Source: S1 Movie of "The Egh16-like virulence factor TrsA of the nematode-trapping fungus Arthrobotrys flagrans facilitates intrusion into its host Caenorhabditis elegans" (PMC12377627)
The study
The authors characterise TrsA in the fungus and also express it in the nematode Caenorhabditis elegans, including from a heat-shock promoter, and then examine the animals.

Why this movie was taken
It is the wild-type reference for a companion movie (S2 Movie) in which worms expressing trsA are picked. It shows live wild-type C. elegans being picked by hand, the routine way of moving worms to a fresh plate. No fungus is part of the caption. Single greyscale view, no fluorescent marker; the blue circle with crosshair is an overlay on the image. The caption does not give the age of the worms, whether they were heat-shocked, the picking tool, the microscope, the frame interval or the scale; no clock or scale bar is visible in the first and last frames.

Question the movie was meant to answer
How do the bodies of wild-type worms look and respond when they are touched and picked, and how does the picking go?

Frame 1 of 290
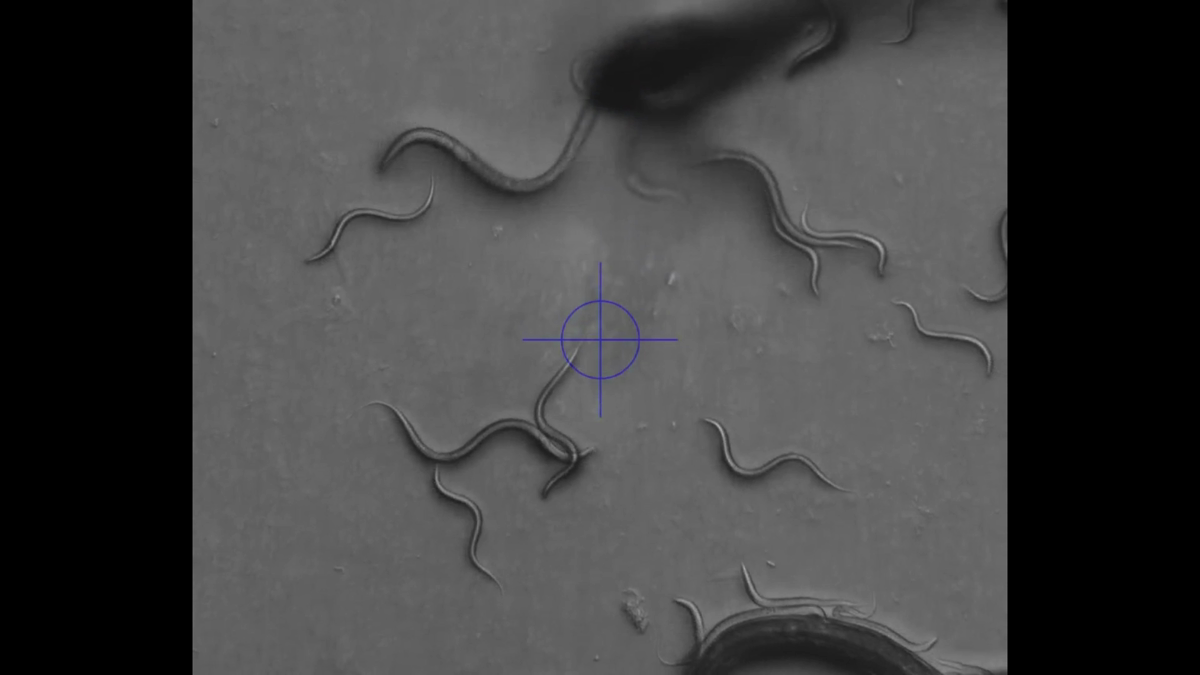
Each of these worms is a pressurised tube: a flexible collagen cuticle and the underlying hypodermis enclose body fluid, gut and gonad, and four strips of body-wall muscle pull against that pressure. From other work, motor neurons alternate contraction between dorsal and ventral muscle, sending bends along the body, while touch receptor neurons beneath the cuticle trigger reversal or acceleration. A thin water film presses the worm against the agar and gives it grip. Picking tests all of this at once: the cuticle must stick to the tool, and the body must bend and take the pull without kinking or breaking. These wild-type animals set the baseline for the trsA-expressing worms.

The worms hold smooth, S-shaped bends with even outlines and tapered ends, as expected of intact, pressurised bodies with working muscle tone, although one frame cannot show movement. Their range of sizes suggests mixed ages. Picking is already under way: the dark, defocused tool covers one end of a large worm, whose free body still curves smoothly without visible kinking. A blurred worm beside the tool lies out of the focal plane, so it is probably already lifted and clinging to it. Other worms lie against one another or along a dark curved edge, probably a break in the agar.

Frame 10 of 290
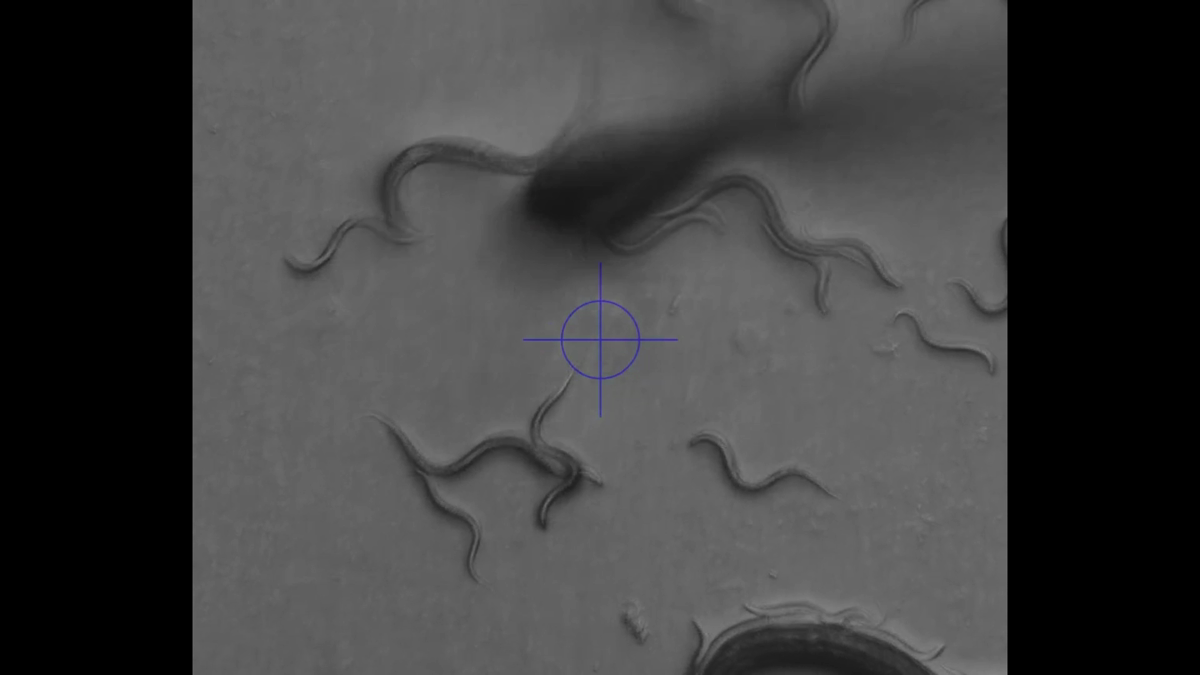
The wild-type worms keep crawling while the tool bends and drags some of them, so muscle-driven movement and passive flexing are superimposed. As the tool sweeps across the large worm, the part nearest it changes from a steep bend to a shallow curve, probably because it is pushed or pulled. Its free end, meanwhile, curls onward and reaches the small neighbour, more consistent with active crawling, possibly an escape from touch, although the tool could also be shifting it. No kink, constriction or leak is visible, so cuticle and internal pressure appear to withstand this load.

The blurred worm sharpens as the tool is lowered and now lies beside another worm, still reaching back to the tool; this supports the idea that it was suspended from it, held probably by surface moisture or bacterial paste. A second thin end swings out behind the tip at the same time, so the tool probably carried more than one slender worm and is setting them down rather than gathering them.

Untouched worms make small advances with smooth bends. The smaller worm below slides along a larger one, showing working locomotion but no obvious alarm response.

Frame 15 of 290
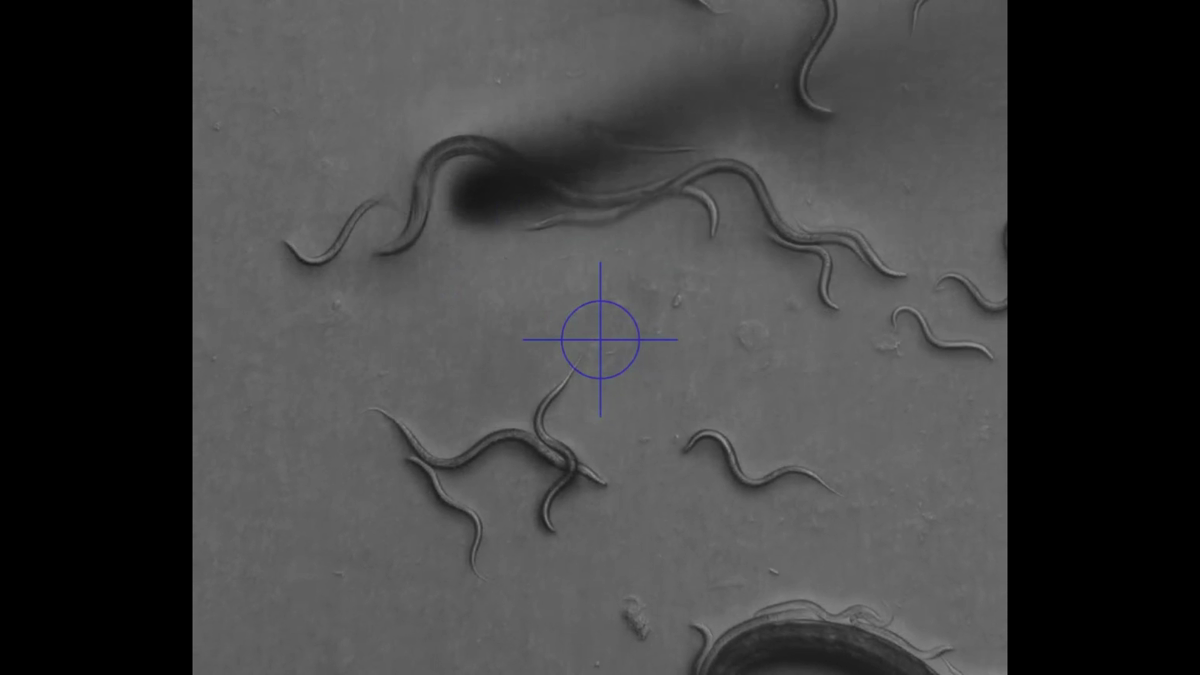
The worms bend under the tool and then come free, which suggests the water film holding them to the agar outweighs its grip on them. As the tool swings away and back, the slender worm beside it is uncovered and lies in focus with both tapered ends apparently free. It was probably set down rather than firmly held; if so, this pass has not picked it. Its exposed end then curls into a tight, smooth hook away from the tool, probably an active contraction of muscle on one side, although recoil could contribute.

The large worm now runs in one long curve under the tool to overlap the worm beyond it. Its free end has slipped past the small neighbour and points the other way, so the two have separated. Crawling and drag could both contribute, but its outline stays even, with no kink or leak.

The worm emerging from beneath the shaft bends its exposed tip sideways, while untouched worms shift only slightly, so there is no sign of a general alarm response.

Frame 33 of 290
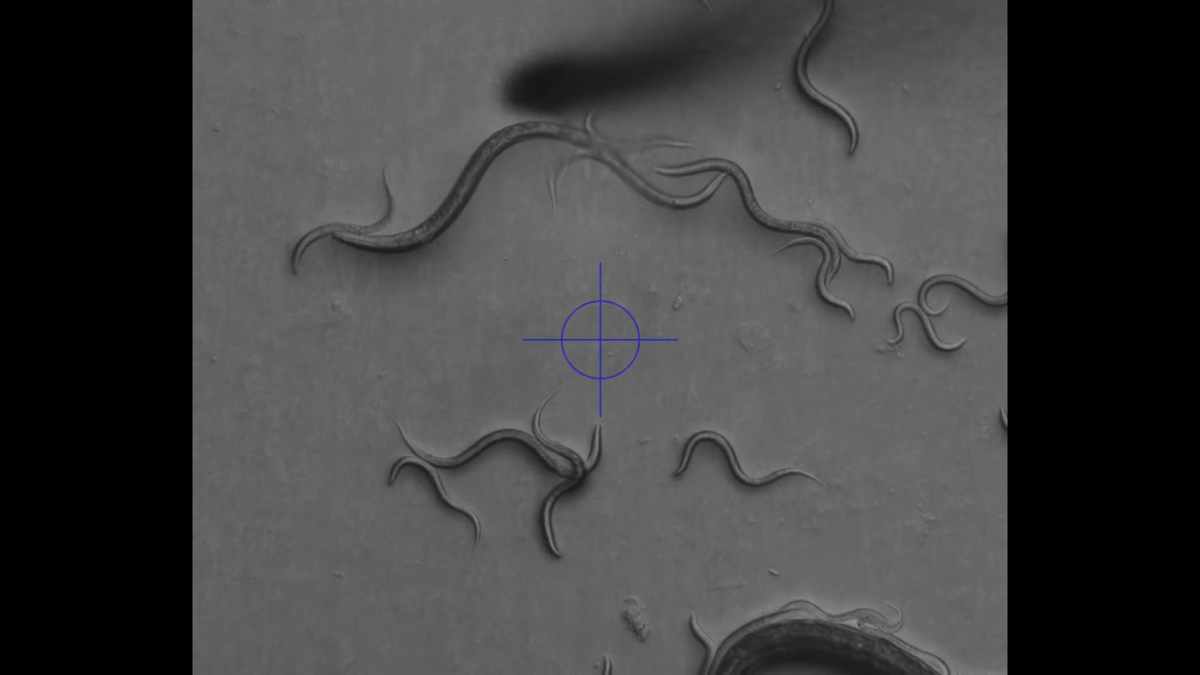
Freed from the load, the worms' own muscles now set their posture, so recovery from touch can be judged without the tool bending them. The tool lifts and hovers with no worm visibly hanging from it, supporting the earlier reading that this pass picked none.

The large worm settles into a smooth, wide S. Its even outline shows no visible kink, bulge or leak where the tool pressed, consistent with an intact cuticle retaining internal pressure. Its near end advances and again overlaps the small neighbour, which bends sharply around it, so their separation was brief.

Slender worms cross the large worm's other end and keep changing their bends with the tool clear of them, best explained by active contraction. Their blurred stretches probably arch above the focal plane where bodies pile up. Elsewhere, untouched worms also crawl and swing their ends, so this movement cannot be attributed to touch alone.

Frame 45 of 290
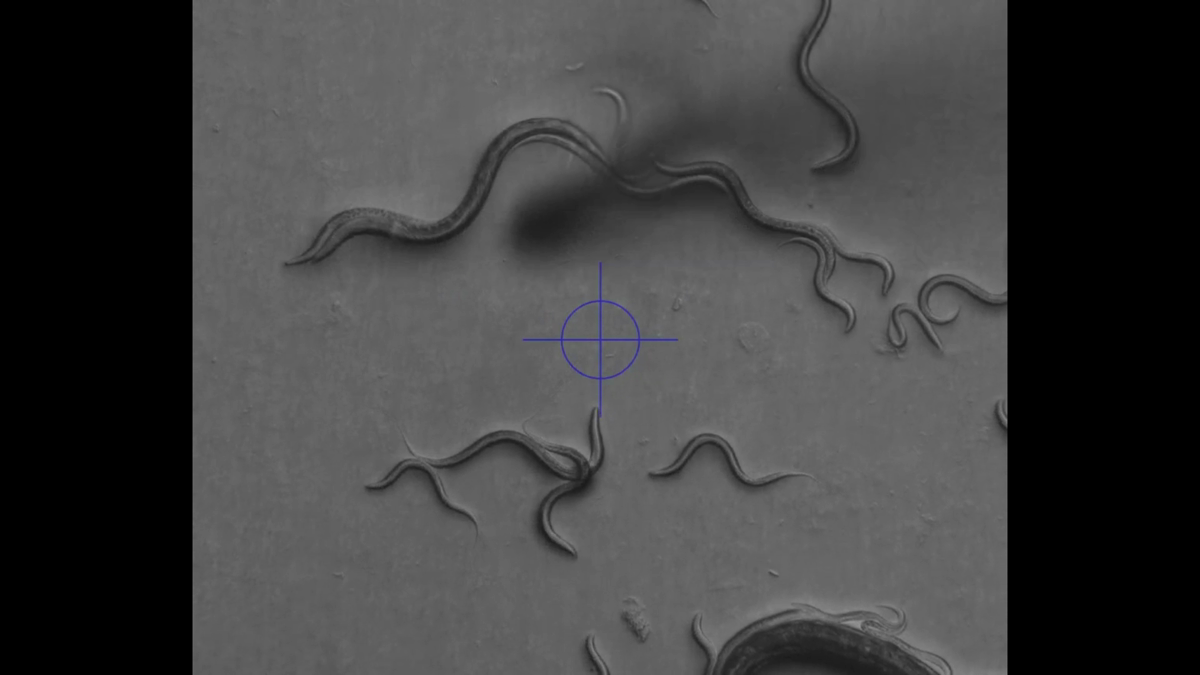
The large worm is propelling itself, which separates active crawling from the tool's pull. Its leading end pushes forward along the small neighbour and forms a new shallow bend beside it, while the crest under the passing tool stays almost in place. Dragging would shift that crest, so the body is best read as threading along its own track, driven by alternating dorsal and ventral contraction. The outline remains smooth, without kink or leak.

The slender worms piled on its rear half rearrange as the tool descends and sweeps over them. One tip rises and curls into a hook, while two other free tips disappear from view. They may have slid alongside the large worm, or the tool may have begun to lift them; a successful pick cannot yet be claimed.

Worms away from the tool also glide forward along their own curves or swing their ends, so the large worm's advance need not be an escape response.

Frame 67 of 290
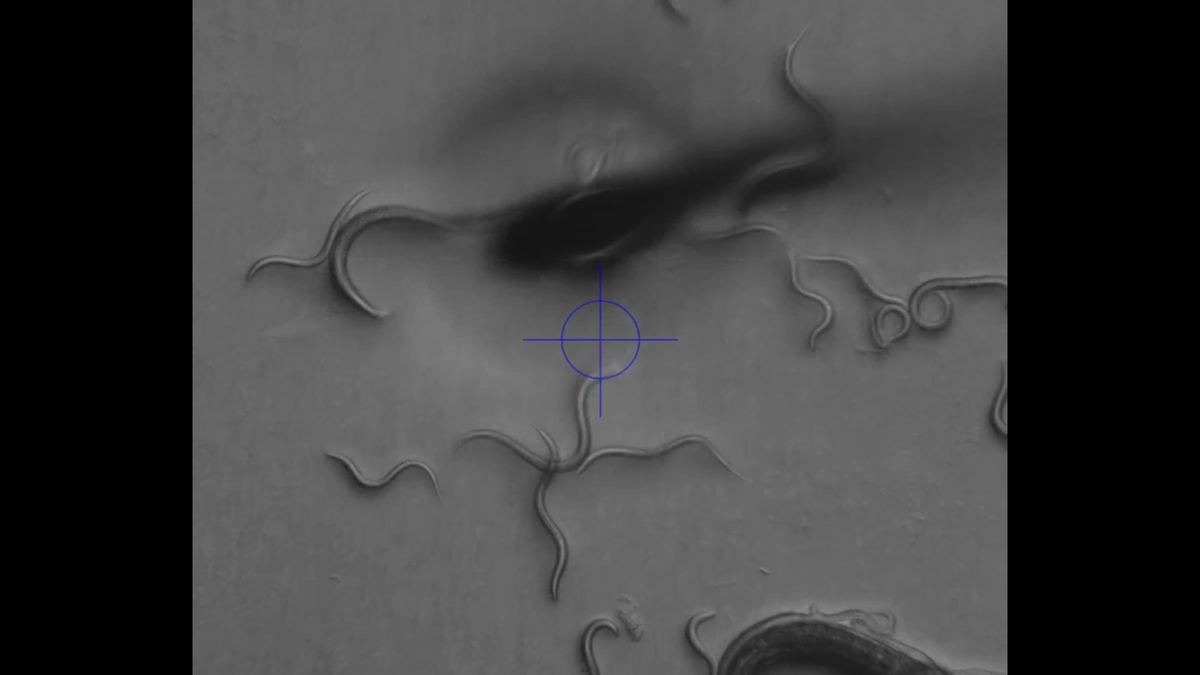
The large worm is now bearing the picking load, and its body takes it by straightening rather than kinking. Before contact, its leading end had already swung away from the small neighbour into a hook, probably by muscle contraction on one side. As the tool settles, the tall crest in its mid-body abruptly flattens and the exposed length runs taut toward the tool, best explained by passive drag. The visible outline stays smooth, without a leak, consistent with a pressurised body inside intact cuticle. A spreading shadow around the tool suggests that it dents the agar, so local blur alone does not show lifting.

The raised slender worm curls from a hook into a closed loop beside the tool, probably an active bend, although contact may contribute. Another worm glides toward the shaft and bends along it instead of fleeing. Thin curved outlines at the tool's edge may be adhering worms or a liquid rim, so capture remains uncertain. Worms away from the tool keep crawling, parting and regrouping.

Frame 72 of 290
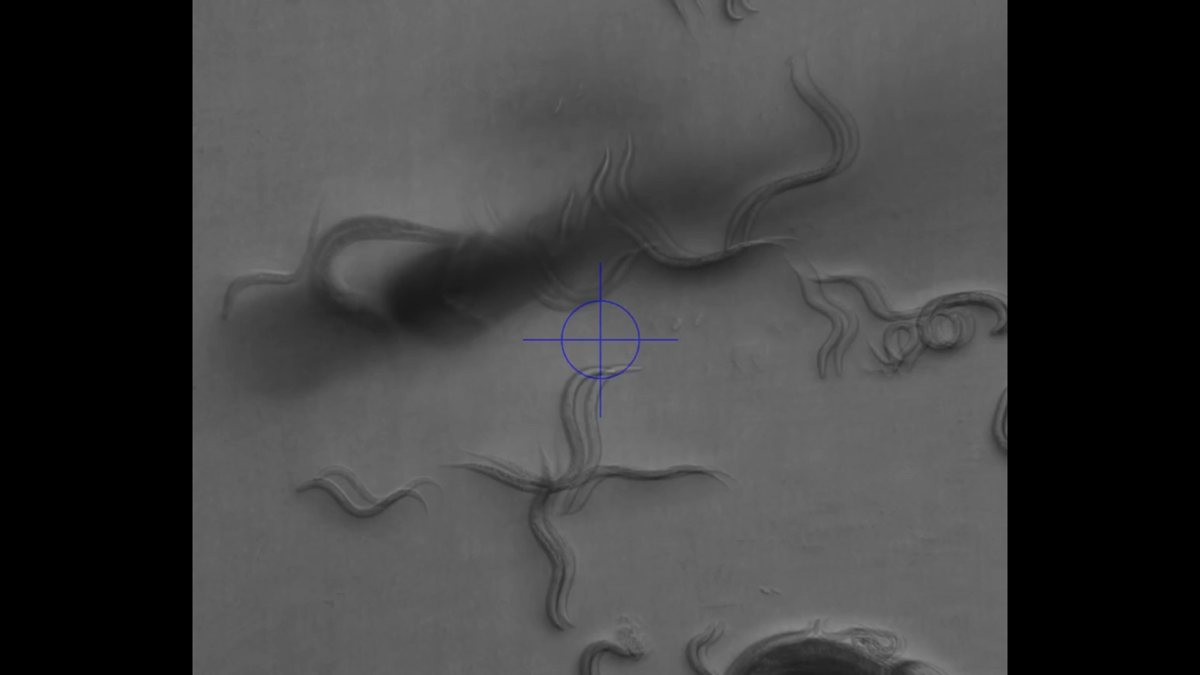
The large worm actively deepens its free-end bend while the tool still loads its rear. Its hook swings inward and its tip turns toward the tool, best explained by a contraction wave along the body-wall muscle, whereas the mid-body between hook and tool stays nearly straight, as expected under passive tension. The tool then moves over the free end. The hook remains a rounded arc with no evident collapse or leak, so the pressurised body still seems intact.

Beside the shaft, the slender worms' loop gives way to separate free tips, and smooth bodies emerge as the tool shifts; some curved outlines at its edge are therefore probably worms rather than a liquid rim. The worm along the shaft keeps an even bend.

The doubled outlines in the latest frame also affect motionless debris, so they reflect a whole-field shift blended between moments, not a sudden response by untouched worms. No worm is clearly lifted, so capture remains unproven.

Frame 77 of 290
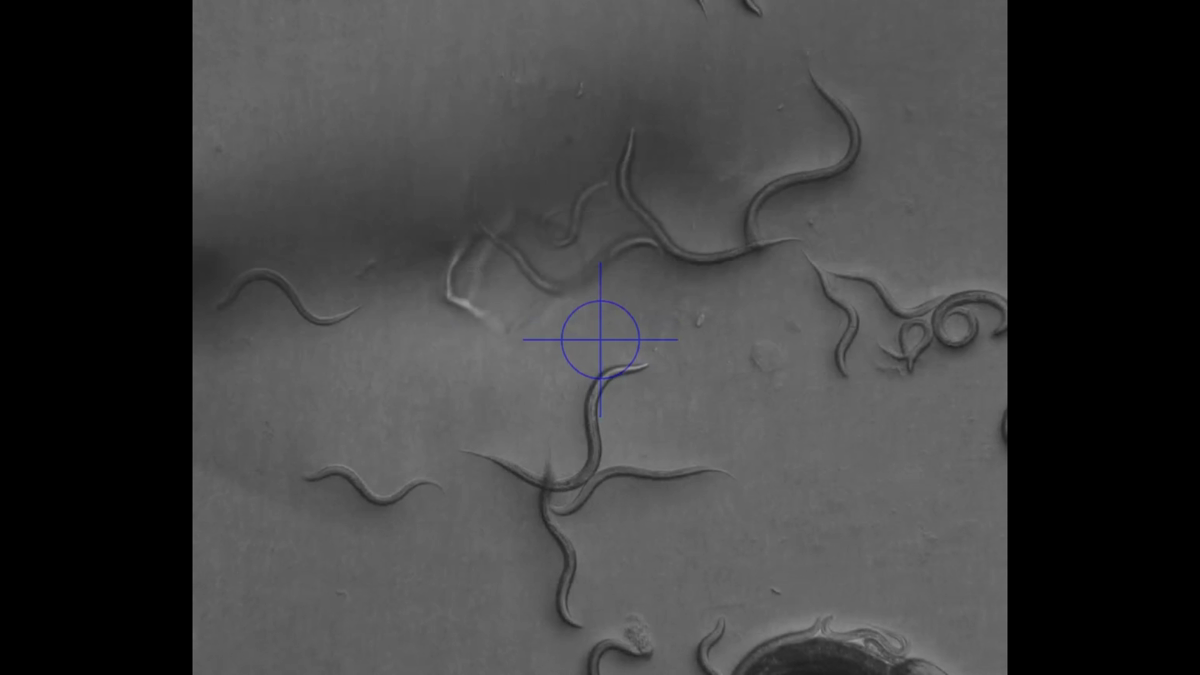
The large worm has most likely been picked: its cuticle stuck to the tool strongly enough to overcome the water film's grip on the agar. Its hooked body vanishes at once as the tool moves aside, and when the tool lifts clear the vacated surface shows no large worm, which is too fast for crawling. The worm itself is not visible on the tool, so capture is inferred from its absence. No torn fragment remains, consistent with a body that held together under the pull. The pale angular outline left behind is probably gouged or dented agar, since its corners are too sharp for a pressurised worm.

The small neighbour stays on the agar and passes from a sharp bend to a smooth wave, probably by muscle-driven reposturing plus release from the large body. Several slender worms also remain beside the agar mark with even curves, so the tool took the large worm without clearing its companions. Untouched worms barely change, giving no sign of a shared alarm.

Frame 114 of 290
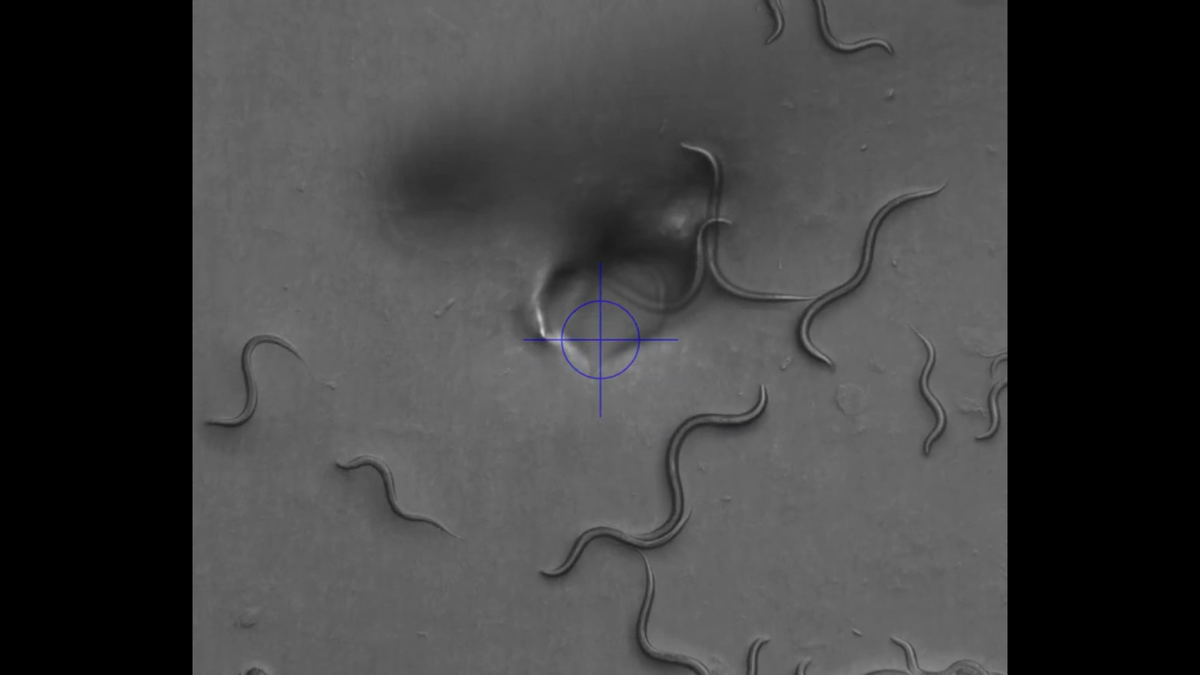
The worms now redistribute by their own crawling, with no new pick visible. The tool leaves the view for roughly frames 81 to 91 and returns out of focus, so whatever it did meanwhile, including losing or taking a worm, is unseen. Beside the gouged agar, separate slender bodies slide together into a shared arc, then mostly lose focus inside the mark. One still holds a sharp free end that bends upward and crosses the long worm. They probably follow the broken edge down into or beneath the agar, where contact and trapped water keep them together, although shadow could hide some. This slightly weakens the inferred capture of the large worm, since it could also be hidden there.

Elsewhere, a worm threads along a larger one: its outstretched end withdraws as its opposite end emerges on the other side, as expected of bends pushing a body along a track. The small worm farther from the mark also glides away in even waves. The plate is shifted midway, so only changes relative to neighbours count. No kink or leak appears.

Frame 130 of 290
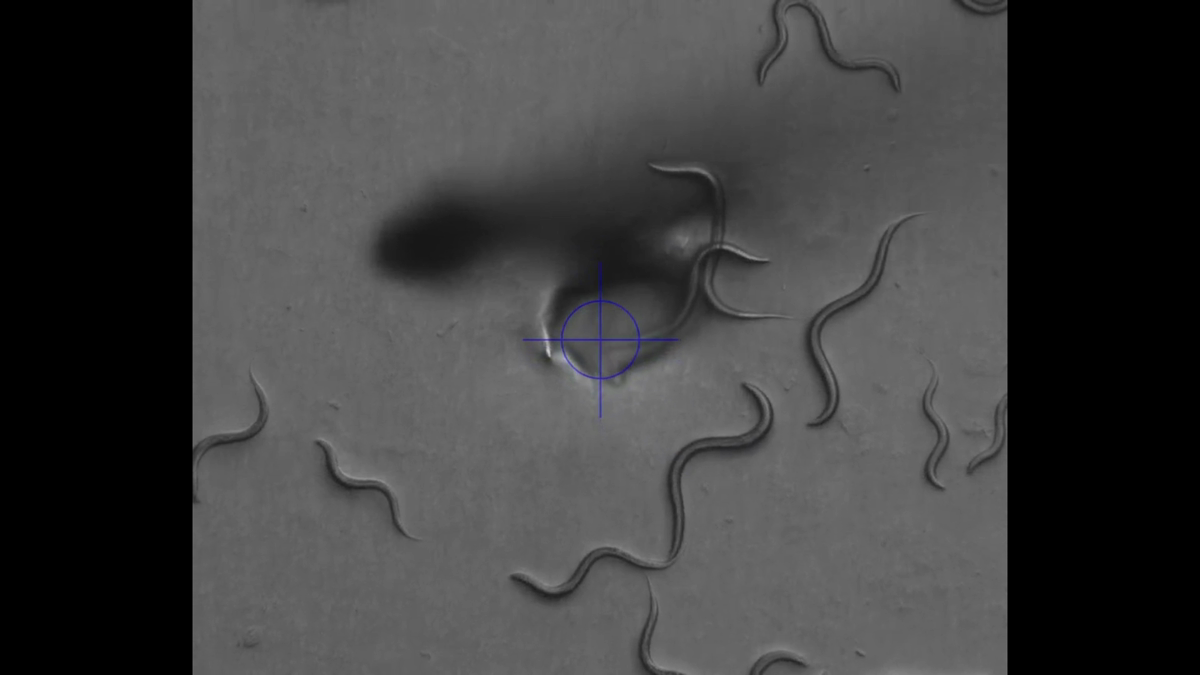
One slender worm is leaving the agar mark under its own power while the tool descends, still out of focus and not visibly touching any worm. The worm that lay half inside pushes its free end across the long worm and straightens it onto open agar, while its rear is drawn out along the rim. The other slender body seen inside does not come out with it. Its loops fade, but a faint curved outline and a tiny bright tip at the far rim late in the interval suggest that it is still down in the mark, so the worms split rather than all leaving. No body as broad as the large worm shows there, which modestly supports the earlier pick, though shadow hides part of the edge and nothing is visible on the tool.

The long worm extends one end beneath the hovering tool as its other end retracts along the same track, so it is not avoiding the tool. Farther off, two overlapping worms slide apart until only their tapered ends meet, and one curls its leading end into a smooth hook. This is probably ordinary crawling driven by alternating muscle contraction.

